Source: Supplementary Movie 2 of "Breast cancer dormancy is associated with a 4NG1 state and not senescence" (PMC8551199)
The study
The authors characterise D2.OR mouse mammary cancer cells, a widely used dormancy model, in mouse liver and in culture. They compare flat (2D) culture with culture on a layer of Matrigel (3D), and ask which kind of cell cycle exit the cells undergo.

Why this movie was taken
It follows cells after a change of environment. D2.OR cells stably expressing the Fucci cell cycle reporter were cultured in Matrigel for 4 days, extracted, replated in 2D on uncoated plastic Ibidi dishes and imaged live every 20 min for about 3 days. Red is mKO2-Cdt1, present in G1; green is Clover-Geminin, present in G2/M; both together (yellow) mark S phase. The top panel shows red and green fluorescence; the bottom panel shows the same field with brightfield added. The clock printed at top left is in minutes. A white scale bar is drawn in each panel without a printed length; the paper's related still images use 30 µm.

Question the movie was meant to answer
How do the cells behave after transfer from Matrigel to plastic, in shape, position, number and reporter colour, and when does anything change?

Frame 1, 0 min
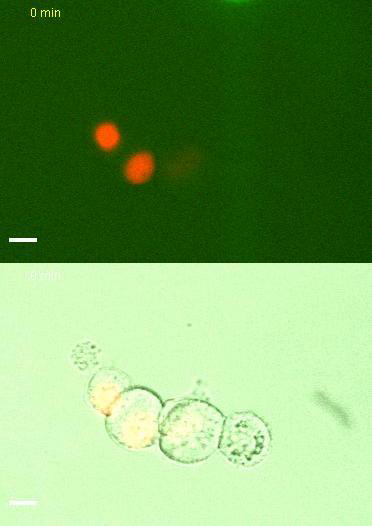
D2.OR mammary cancer cells leave the cell cycle when grown on Matrigel. The experiment asks whether adhesion to stiff plastic lets them return to it, as a reversible quiescence would allow, or whether the arrest persists, as in senescence. The Fucci reporter follows ubiquitin-driven proteolysis: mKO2-Cdt1 builds up in G1 and is destroyed as DNA replication gets under way, while Clover-Geminin accumulates from S phase and is destroyed by APC/C from late mitosis through G1. Cdt1 alone therefore means a G1-like state, and cannot by itself separate cycling G1 from G0 or senescence.

At the start, four round cells still hold together in a short chain, with tight, flattened contacts and no visible lamellipodia, so cell-cell adhesion has outlasted extraction and spreading on the plastic has not begun. Two cells have strong nuclear Cdt1 without Geminin, placing them in G1 or arrested there. Their neighbour has only a faint, blurred Cdt1 signal, perhaps because its nucleus lies out of focus or expresses little reporter. The coarsely granular end cell shows neither reporter and may be stressed or dying; the small granular body at the other end is probably a cell remnant. If the bar is 30 µm, these cells are strikingly large, which would fit growth without division but does not prove senescence. The only Geminin signal lies at the field's edge, outside this group.

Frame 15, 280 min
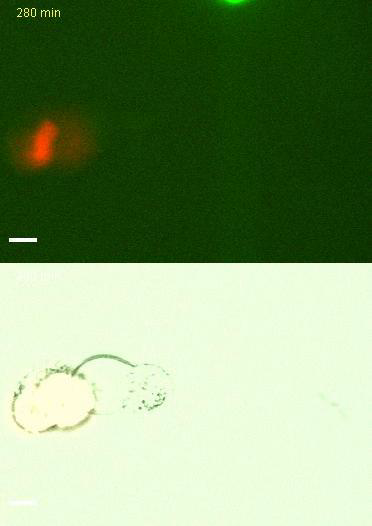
The D2.OR cells stay joined and round as their chain folds into a tighter cluster, so cell-cell adhesion still outweighs adhesion to the plastic. The two Cdt1-positive cells press together by 140 min. Their nuclei then overlap in one elongated signal, which is neither a division nor proof of fusion. Cortical actomyosin tension acting through cadherin contacts could produce this compaction, but so could rolling of a barely attached cluster.

The cluster first shifts one way, then turns back and drifts sideways, ending more than a scale-bar length from its start. With no lamellipodia visible, passive movement seems likelier than crawling. The pale cell and the granular end cell are carried along.

Cdt1 persists and Geminin never appears in the cluster, so there is no sign of S-phase entry. Blurring of the Cdt1 signal probably reflects nuclei leaving focus. Nearly five hours is too short to tell quiescence from senescence, since quiescent cells usually need many hours to re-enter S phase.

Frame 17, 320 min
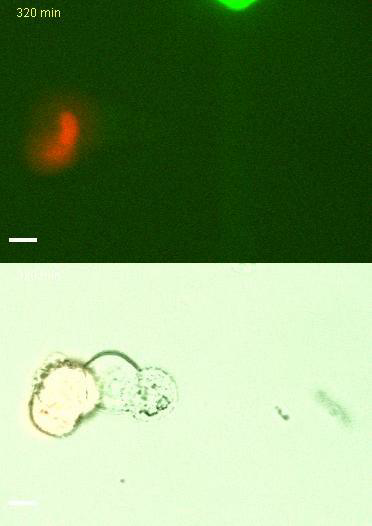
The D2.OR cluster is still turning and compacting without spreading, so the cells remain held mainly by one another. The Cdt1-positive pair swings more upright and moves about half a scale bar toward the pale cell, while the granular end cell shifts much less. Contact tension or rolling of the loosely attached pair could each explain this, and with no lamellipodia visible there is still no evidence of crawling.

The two Cdt1 nuclei are briefly distinguishable at 300 min, then overlap again as a curved signal. This supports separate nuclei changing position, and argues against the nuclei having fused. Both keep Cdt1 without detectable Geminin, so they remain in a G1-like state.

The granules of the pale cell are clearer, probably because focus changed. At the field's edge, more of the Geminin-positive cell comes into view, consistent with movement inward; its reporter marks an unarrested S/G2-like state but tells us nothing about this cluster.

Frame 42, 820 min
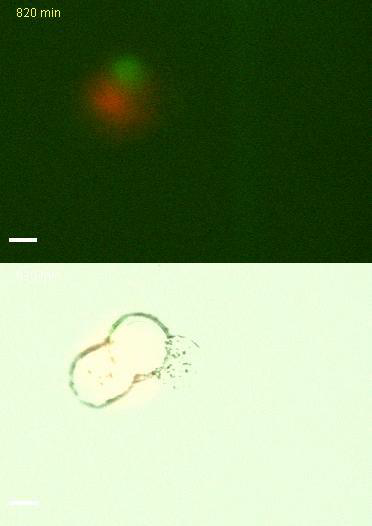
One member of the D2.OR cluster, the previously pale cell, now accumulates Geminin, the first sign that APC/C activity has fallen and a cell has entered an S/G2-like state. A weak patch lies under its arched outline by about 360-420 min, and it is several times stronger and more compact by 820 min. It stays with that cell as the cluster turns and while the edge cell comes in and out of view, which argues against spill-over. Neither DNA replication nor division is shown.

The partner cells keep Cdt1 without clear Geminin, so any release from G1 is uneven. A third, dimmer Cdt1 signal becomes distinguishable beside the bright pair by about 500-540 min, so there are probably three G1-like nuclei. Their Cdt1 dims and spreads late, but the cluster's summed Cdt1 falls by only about a fifth, so most of this is nuclei leaving focus rather than Cdt1 destruction.

After nearly 14 h on plastic, the cells still have not spread: they roll over one another into two overlapping rounded profiles. The granular cell stays attached; its outline is clear at 740 min and washes out at 820 only with saturated brightfield, so it has not visibly disintegrated.

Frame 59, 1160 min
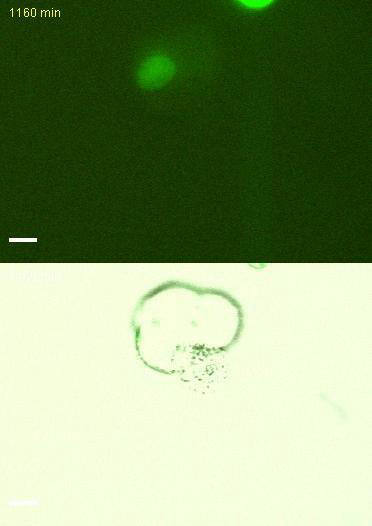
The D2.OR cluster is leaving G1: its summed Cdt1 halves between 820 and about 890 min and is down to about a tenth by 940-960. Defocus cannot explain this, because the sum had held nearly steady while the nuclei blurred. Fucci Cdt1 probes are destroyed by SCF-Skp2 or, in other versions, by a CUL4 ligase as cells enter S phase [PMC10958192], so this fits the start of DNA replication. All Cdt1 signals fade within about two hours, so probably two or three cells cross the G1/S boundary almost together. No unrelated Cdt1-positive cell is in view as a control for that channel.

Geminin, which persists only while APC/C activity is low, sharpens into a well-defined oval nucleus by 840-880 min, continuous with the pale cell's earlier signal, and the cluster's total nearly doubles by 1160. At 880 min the two reporters overlap, but stacked nuclei could mimic an S-phase double-positive cell. A faint Geminin haze over the neighbouring lobe from about 1040 min may be a second cell following, out of focus.

The granular cell remains attached with a rounded outline. After 19 h the cells are still round, cohesive and undivided, so reporter change precedes visible spreading.

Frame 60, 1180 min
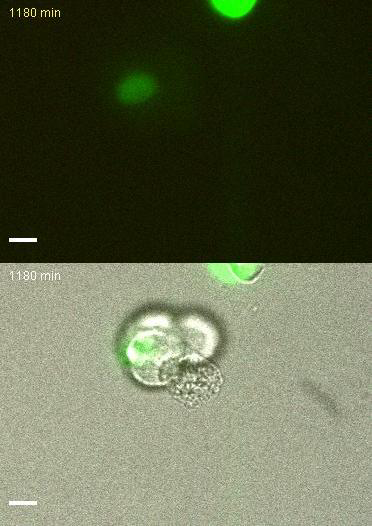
The D2.OR cluster stays in its Geminin-positive, Cdt1-negative S/G2-like state. The oval Geminin nucleus remains within the left-hand lobe with no Cdt1 signal, and nothing suggests that APC/C has switched back on to destroy Geminin. Its apparent dimming comes mostly with a drop in the whole background; above background the nucleus is only about a sixth weaker, which a change of focus could cause. The haze over the neighbouring lobe looks fainter for the same reason, so a second cell following is neither supported nor excluded.

Clearer brightfield shows rounded, overlapping cells still joined to the granular cell, which has an intact outline but no reporter and remains probably stressed or dying. No division or lamellipodia are visible. The cluster shifts by about a scale bar, and the Geminin-positive edge cell moves the same way, so field or fluid movement is likelier than crawling. The granular cell shifts less, suggesting slight rotation.

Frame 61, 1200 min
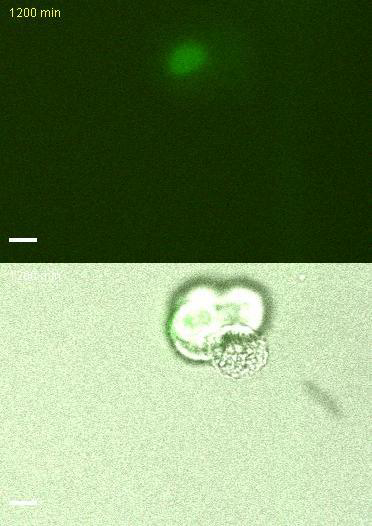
The D2.OR cluster remains in its Geminin-positive, Cdt1-negative S/G2-like state, with no sign of mitosis. One cell still holds a single oval Geminin nucleus. The two pale patches in its lobe appear where brightfield is saturated, and fluorescence shows no second nucleus, so they are not evidence of division. Geminin looks brighter, but the whole background rises too, so this is not measurable accumulation. The haze over the neighbouring lobe returns faintly along with the background, leaving a second cell's entry into S phase unresolved.

The cells move together by about two scale-bar lengths in 20 min, with the granular cell keeping nearly the same place and orientation against its partners. The Geminin-positive edge cell leaves the field, consistent with the same movement. Such rapid, rigid displacement without lamellipodia fits fluid flow or a field shift better than migration. Cell-cell adhesion therefore persists, while firm attachment to plastic and spreading remain undemonstrated at 20 h.

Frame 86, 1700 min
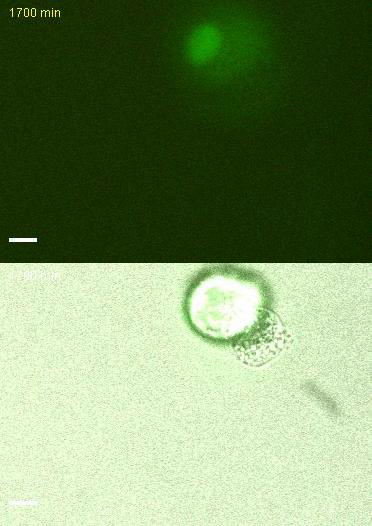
The D2.OR cluster keeps accumulating Geminin without Cdt1 while its living cells draw into a tighter ball. The notch between the two lobes shallows by 1360 min, and by 1700 min they form one nearly round profile. Cadherin adhesion and cortical tension could drive this compaction, but one cell rolling over the other would look similar, so it shows neither fusion nor cell loss.

One oval Geminin nucleus persists without splitting or losing signal. Nearly 13 h after Cdt1 disappeared, this fits a long S/G2 or a G2 delay, with no sign yet of mitosis.

The Geminin summed over the cluster roughly doubles between 1200 and 1700 min. Most of the gain is in the haze beside the nucleus, which nearly triples and comes to outweigh the focused nucleus, against a similar background. That is too much to be the nucleus's own blur, so at least one more cell, held out of focus, is probably accumulating Geminin. The bright Geminin-positive cell at the edge at 1360 min is gone by 1440, so it does not explain the later haze.

The cluster drifts back and forth with the reporter-negative granular cell attached, which puts out small knobs at times. After 28 h, the cells have still not spread.

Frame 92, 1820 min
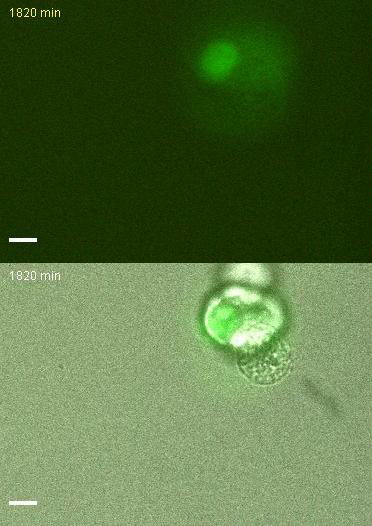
The D2.OR cluster still shows no Geminin destruction or division, but its cells are rearranging and their surfaces have become active. A short knob projects beside the main ball at 1720 min. A necked, bulb-tipped protrusion extends from the granular cell at 1760, leaving only a small bump on its rim by 1780. Actomyosin-driven blebbing is plausible, in a stressed or dying cell or in a rounded cell with weak substrate adhesion, although attached debris could look similar. These are not lamellipodia and do not establish spreading.

Between 1760 and 1780 min, a rounded lobe appears on the far side from the granular cell and persists, partly outside the field. One oval Geminin nucleus remains and the lobe has no distinct nuclear signal, so this does not look like mitosis. It could be a hidden partner rolling out, an arriving cell or a dead one, and the frames do not decide.

The cluster's total Geminin stays as high as at 1700 min, and the haze beside the nucleus persists, as expected if a second S/G2-like nucleus lies out of focus.

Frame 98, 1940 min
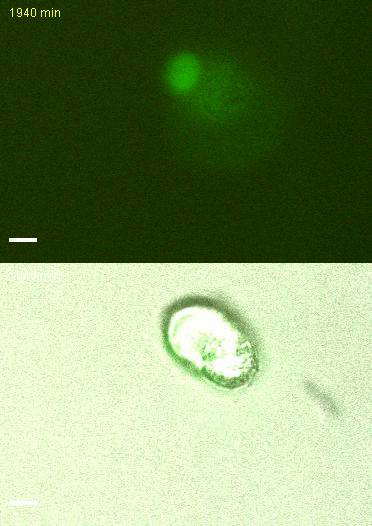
The D2.OR cells are still Geminin-positive, Cdt1-negative and undivided, while the granular cell blebs and is then drawn or rolled against its partner. One small bulb appears on the granular cell's free end at 1900 min and two by 1920, strengthening the case for blebbing, probably from local membrane-cortex failure in a stressed or dying cell. By 1940 it merges into one oval profile with the main ball and the blebs are hidden. This is rapid overlap or tightening of a loosely attached cluster, not fusion or spreading.

The extra lobe shows as a rounded, reporter-free body at 1840, is replaced by several smaller bodies by 1860 and has left by 1920. A passing or fragmenting dead cell fits this best.

The single focused Geminin nucleus shows no splitting or loss. By 1940 the haze lies largely over and beyond the granular end and looks textured there, probably because the granules scatter the light. The granular cell had no such signal earlier, and the haze still holds at least as much Geminin signal as the focused nucleus. Autofluorescence is therefore unlikely, and one or more out-of-focus S/G2-like nuclei fit better.

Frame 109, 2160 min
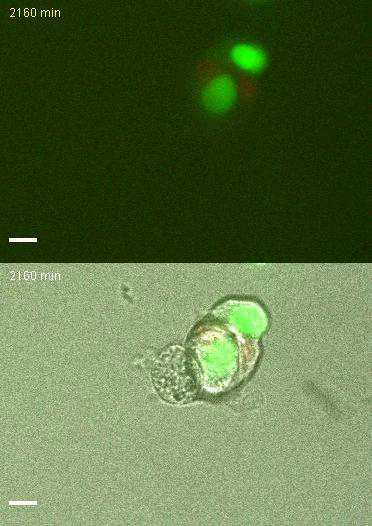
The D2.OR cluster now contains two distinct nuclei with Geminin and no clear nuclear Cdt1, so two cells are in an S/G2-like state. The haze contracts from 2020 min and two sharp nuclei are present by 2060, while the cluster's total Geminin stays about the same. The second nucleus was therefore most likely already in the cluster and has rolled into focus. The two are unlikely to be newborn daughters, because APC/C destroys Geminin in late mitosis.

Cdt1 also begins to return. Faint patches flank the lower nucleus from 2080 min, and the Cdt1 total, near background at 2000, about doubles by 2160. Rising signal favours reporter building up in Geminin-free, G1-like cells over autofluorescence. They could come from an unseen division, from Geminin loss without mitosis, or from arriving cells; the steady Geminin total gives no clear support for the first two.

The cells also change shape. Reporter-free lobes bulge around the cluster at 2000, are drawn out at 2020 and irregular by 2040; they may be protrusions, rearranging or arriving cells, or debris. By 2080 the cells look stretched and flatter with sharp margins, the first hint of adhesion to plastic, then draw together by 2160. A faint, membrane-like fringe remains, but stable spreading is unproven. The granular cell stays attached and reporter-negative.

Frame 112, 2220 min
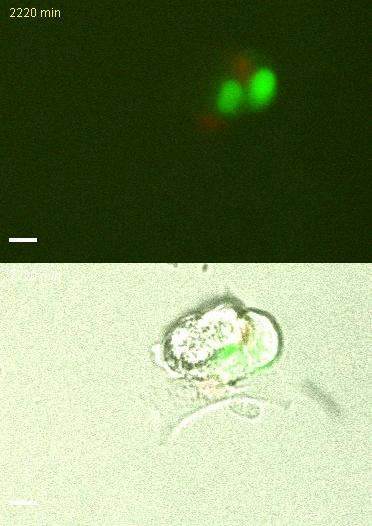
One D2.OR cell now appears to be spreading on the plastic, the strongest sign so far of substrate adhesion. A thin, smooth margin lies along the cluster's underside at 2180 min, lengthens by 2200, and by 2220 forms a broad arc with a flat, granular sheet behind it. This is probably a lamella pushed out by actin polymerisation and held by integrin adhesions, although a membrane tether left as the ball rolls away remains possible. It makes the fringe seen at 2160 more likely to be living membrane than debris.

The rest of the cluster stays rounded and rotates, drawing the granular cell against its partners. Both nuclei keep Geminin, without clear Cdt1 or mitosis; the smaller, sharper outline of the dimmer one probably reflects tilt or focus.

Two Cdt1-channel patches lie outside the Geminin nuclei. One moves with granular cytoplasm into the flat sheet, the other stays on the opposite side, and the summed signal keeps rising. Continued accumulation favours Cdt1 in separate G1-like cells, one of them the spreading cell, over autofluorescent organelles.

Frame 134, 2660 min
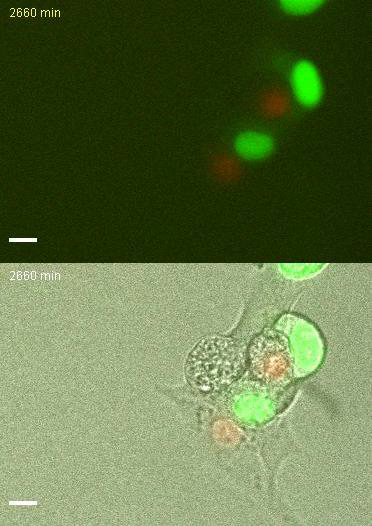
The D2.OR cluster is opening out into individually recognisable cells as some spread, so integrin-based adhesion to plastic is probably beginning to compete with cell-cell cohesion. The thin margin seen earlier gains pointed, anchored-looking corners by 2300 min, with a triangular extension on the opposite side, which favours a lamella over a passive tether. By 2440 the ball has loosened and long, thin processes persist, though several cells remain rounded.

Cell cycle states are mixed. Two nuclei hold Geminin throughout without mitosis, while Cdt1 rises further and resolves into three round nuclei: one in a flat cell, one in a granular round cell, and one that moves outward into the opposite extension. That third cell then crosses the G1/S boundary in view. Its Cdt1 is steady to 2560-2580, falls to under half by 2620 and is gone by 2660, while a faint Geminin patch becomes detectable at the same place. It is well inside the field and the other Cdt1 nuclei keep their signal, so Cdt1 was destroyed in this cell rather than lost from view or focus. A spread cell on plastic can therefore enter S phase.

With the reporter-negative granular cell, about six cells are now distinguishable, against four at the start. Hidden partners, arrivals or an unseen division could explain this, so proliferation is not demonstrated.

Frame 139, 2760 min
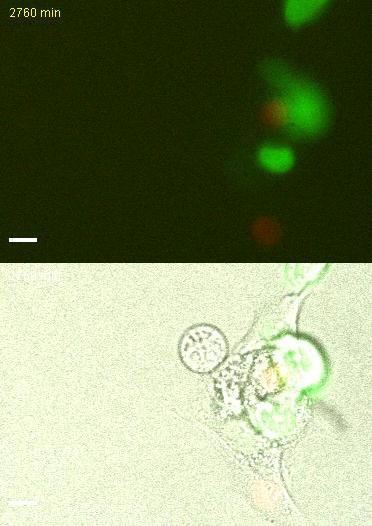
Adhesion and crawling now visibly pull the D2.OR cluster apart. The flat Cdt1-positive cell moves outward with pointed processes, doubling its nucleus's distance from the lower Geminin nucleus, mostly after 2720 min. Movement relative to neighbours suggests actomyosin-driven migration on new substrate adhesions; Cdt1 persists, so spreading does not require S-phase entry.

In the round upper cell, Geminin abruptly changes between 2720 and 2740 min from a compact nucleus to a broad, dimmer glow. Nuclear envelope breakdown at mitotic entry would release Geminin this way, but the glow reaches beyond the cell rim, so lifting out of focus is also plausible. The lower nucleus stays sharp, so the whole field has not defocused. No division is visible. Yellow beside it is probably Cdt1/Geminin overlap between neighbours, not S phase.

The flat cell in the upper extension, which has just lost its Cdt1, continues to gain Geminin, as expected after G1/S; late in this interval light from the bright neighbour adds to its signal. At 2760 min a smooth, reporter-free sphere separates from the granular mass; overlapping cells coming apart or a dying cell fragmenting fits better than division.

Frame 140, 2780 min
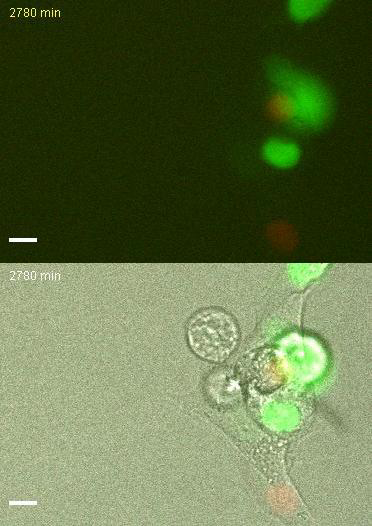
D2.OR cells keep separating by crawling on the plastic, with no sign of division. Relative to the lower Geminin nucleus, the flat Cdt1-positive cell moves out by roughly another third of a scale bar. Its trailing granular cytoplasm stays stretched toward the cluster, which fits adhesion-dependent migration in a G1-like state better than drift of the whole group.

In the round upper cell, Geminin remains a diffuse glow reaching past the cell rim. The cell is still round and shows no chromosome plate or furrow. Persistent Geminin argues against mitotic exit, but mitotic entry and a nucleus lifted out of focus remain unresolved. The lower nucleus stays compact.

The reporter-free sphere stays apart, full of vesicle-like texture, and a second smooth, rounded body now stands where granular material lay. Clearer brightfield may simply reveal it, but a stressed or dying cell swelling or blebbing would look similar. Neither body carries a reporter-labelled nucleus, so they are not evidence of newborn daughters.

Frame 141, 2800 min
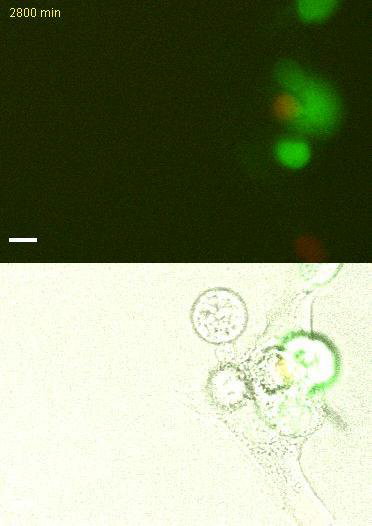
The flat Cdt1-positive D2.OR cell keeps crawling outward while still in a G1-like state. Most of the group shifts slightly together, but this nucleus travels further, ending about half a scale bar farther from the lower Geminin nucleus and partly out of the field. Behind it, a long, smooth, inward-curving edge now runs back to the cluster. Such edges usually form where contractile actomyosin pulls membrane taut between adhesions, so the cell is probably gripping the plastic while still tethered to its neighbours.

The upper round cell's Geminin remains diffuse, without a furrow or Geminin loss. Three frames without progress make a nucleus out of focus somewhat likelier than mitotic entry, though a mitotic delay remains possible. The lower nucleus stays compact and Geminin-positive.

The reporter-free sphere moves away from its rounded neighbour, with a small vesicle-like body between them. This suggests loosening or blebbing of a poorly attached, perhaps dying cell. Saturated brightfield hides its interior, so its viability cannot be judged.

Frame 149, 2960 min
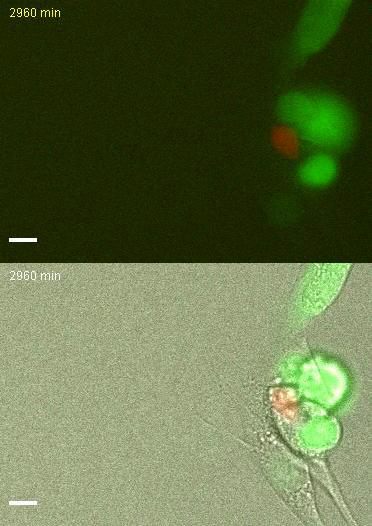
Adhesion to the plastic is now sorting the D2.OR cells into spread cells and rounded ones. The Geminin-positive cell at the edge, round at 2800 min, extends inward with a tapering process and is spindle-shaped by 2900, so an S/G2-like cell can also spread. Its Geminin fills the visible cell body without a distinct nucleus, which may lie outside the field. Below the cluster, a flat cell with long, thin processes carries a faint, nucleus-like Geminin patch, perhaps early accumulation or weak reporter expression. The flat Cdt1-positive cell has crawled out of the field.

The reporter-free sphere reaches the field's edge by 2820 and is gone by 2860, as is its rounded neighbour, which fits loss of poorly attached, probably dying cells.

The granular cell's Cdt1 nucleus separates from the neighbouring Geminin glow and loses its mixed signal, confirming overlap rather than S phase. The upper round cell's Geminin stays diffuse for over 3.5 h without division, so a nucleus held above focus is now likelier than mitosis. The smaller Geminin-positive lobe beside it traces back to the flat cell that lost Cdt1 around 2640, so that cell keeps its S-phase-like state.

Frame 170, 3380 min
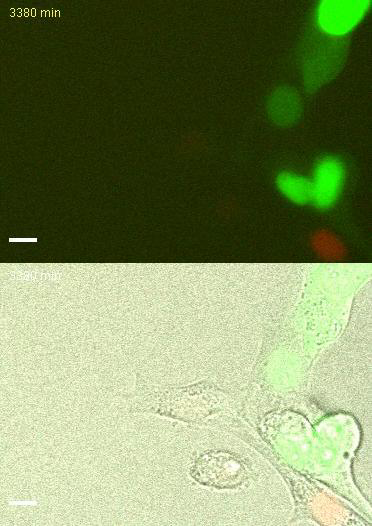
One D2.OR cell divides, the clearest evidence that some of these cells can complete the cell cycle on plastic. The flat, weakly Geminin-positive cell still has a compact nucleus at 3040 min. By 3060 it has rounded up almost in place and its Geminin fills the whole cell at about half the nuclear intensity, as when the nuclear envelope breaks down. Geminin is lost between 3080 and 3100, as APC/C destroys it in late mitosis. The cell is constricted at 3120-3140, partly cut by the field's edge, and by 3160 two bodies are joined by a narrow neck. This bridge lasts until about 3300, and by 3380 the bodies are apart, each with a faint Cdt1 patch: two daughters entering G1. Mitotic exit takes under two hours after rounding.

Other cells stay undivided. The upper round cell's diffuse Geminin sharpens back into one nucleus, so defocus, not mitosis, explains the glow. The smaller lobe resolves into a separate dim Geminin nucleus in a flat cell, the one that lost Cdt1 earlier. The Cdt1 nucleus of the granular round cell slides past the Geminin pair and that cell spreads as a spindle. The edge cell's very bright Geminin nucleus comes into view from 2980.

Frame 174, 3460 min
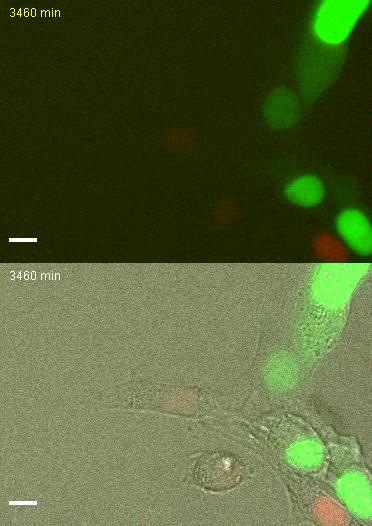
The last rounded pair of D2.OR cells is now coming apart, so adhesion to plastic is overcoming cell-cell cohesion here too. The two Geminin nuclei touch until 3400 min, a gap opens by 3420, and by 3460 the distance between their centres has nearly doubled. The brighter nucleus turns and slides past its partner toward the Cdt1-positive spindle, and the bulging, refractile outline of its cell gives way to low, ruffled margins, while the partner keeps a curved rim. This looks like spreading with nuclear movement driven by actomyosin. Both nuclei stay intact and Geminin-positive, so the moving cell spreads in an S/G2-like state, without dividing.

The two daughters show slightly clearer Cdt1 and no Geminin, as expected in early G1. One is elongated, with a long process pointing away from the group; its sister remains round with bright vesicles, so it is spreading more slowly or is stressed. The very bright edge nucleus and the dim Geminin nucleus keep their states, with no sign of mitosis.

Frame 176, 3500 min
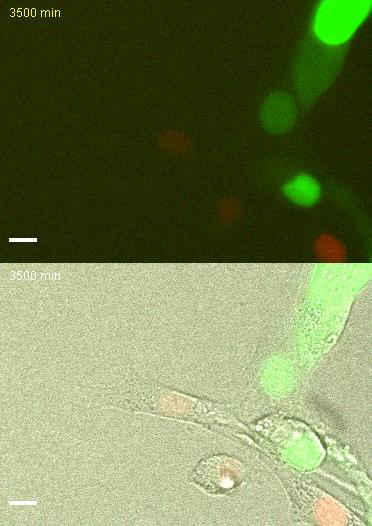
Migration is now carrying one Geminin-positive D2.OR cell away from its partner, so these cells can crawl on plastic in an S/G2-like state. Its brighter nucleus moves past the Cdt1-positive spindle, is cut by the field's edge at 3480 min and is gone by 3500, while neighbouring nuclei barely shift. A faint Geminin-containing process still trails back to the partner, which fits a crawling cell whose rear has not yet released. Leaving the field, rather than Geminin destruction, explains the lost signal; its later fate is unknown.

The remaining nucleus keeps Geminin but draws out to a blunt point on the side away from the departing cell, perhaps through cytoskeletal tension. Its cell keeps a thick, curved, refractile rim and has not flattened.

Both daughters retain Cdt1 without Geminin, and it is still building up, consistent with G1. The rounder sister gains a pointed end, possibly the start of spreading, though its bright inclusion leaves stress possible.

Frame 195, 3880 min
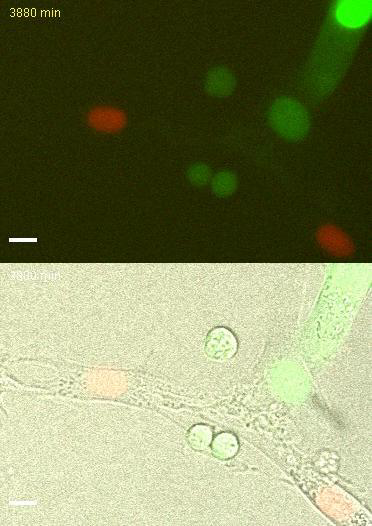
One D2.OR cell on the plastic breaks up while holding Geminin, so not every cell that reaches an S/G2-like state survives to divide. Its nucleus is compact to 3580 min; at 3600 the cell surface blebs and the nucleus distorts, and by 3620 they are replaced by a dim streak and several round bodies of unequal size, most containing Geminin. Daughters should have lost Geminin at mitotic exit, as the earlier dividing cell did, so this fits apoptotic-type blebbing, with leaked nuclear reporter sealed in membrane-bound fragments. The cause is unknown. A brighter Geminin body over the lower Cdt1 nucleus from 3640 min is overlap, not S phase, and is gone by 3820, leaving reporter-free vesicles. Three fragments persist.

Both daughters do well: the rounder one is a spindle by 3560 min. Their Cdt1 rises about threefold, while the lower Cdt1 nucleus stays nearly constant, consistent with G1 accumulation, though whether they will cycle again is unknown. The rounder sister crawls to the field's edge by 3820 and leaves; the other lengthens along the same track. The dim Geminin nucleus stays intact and undivided.

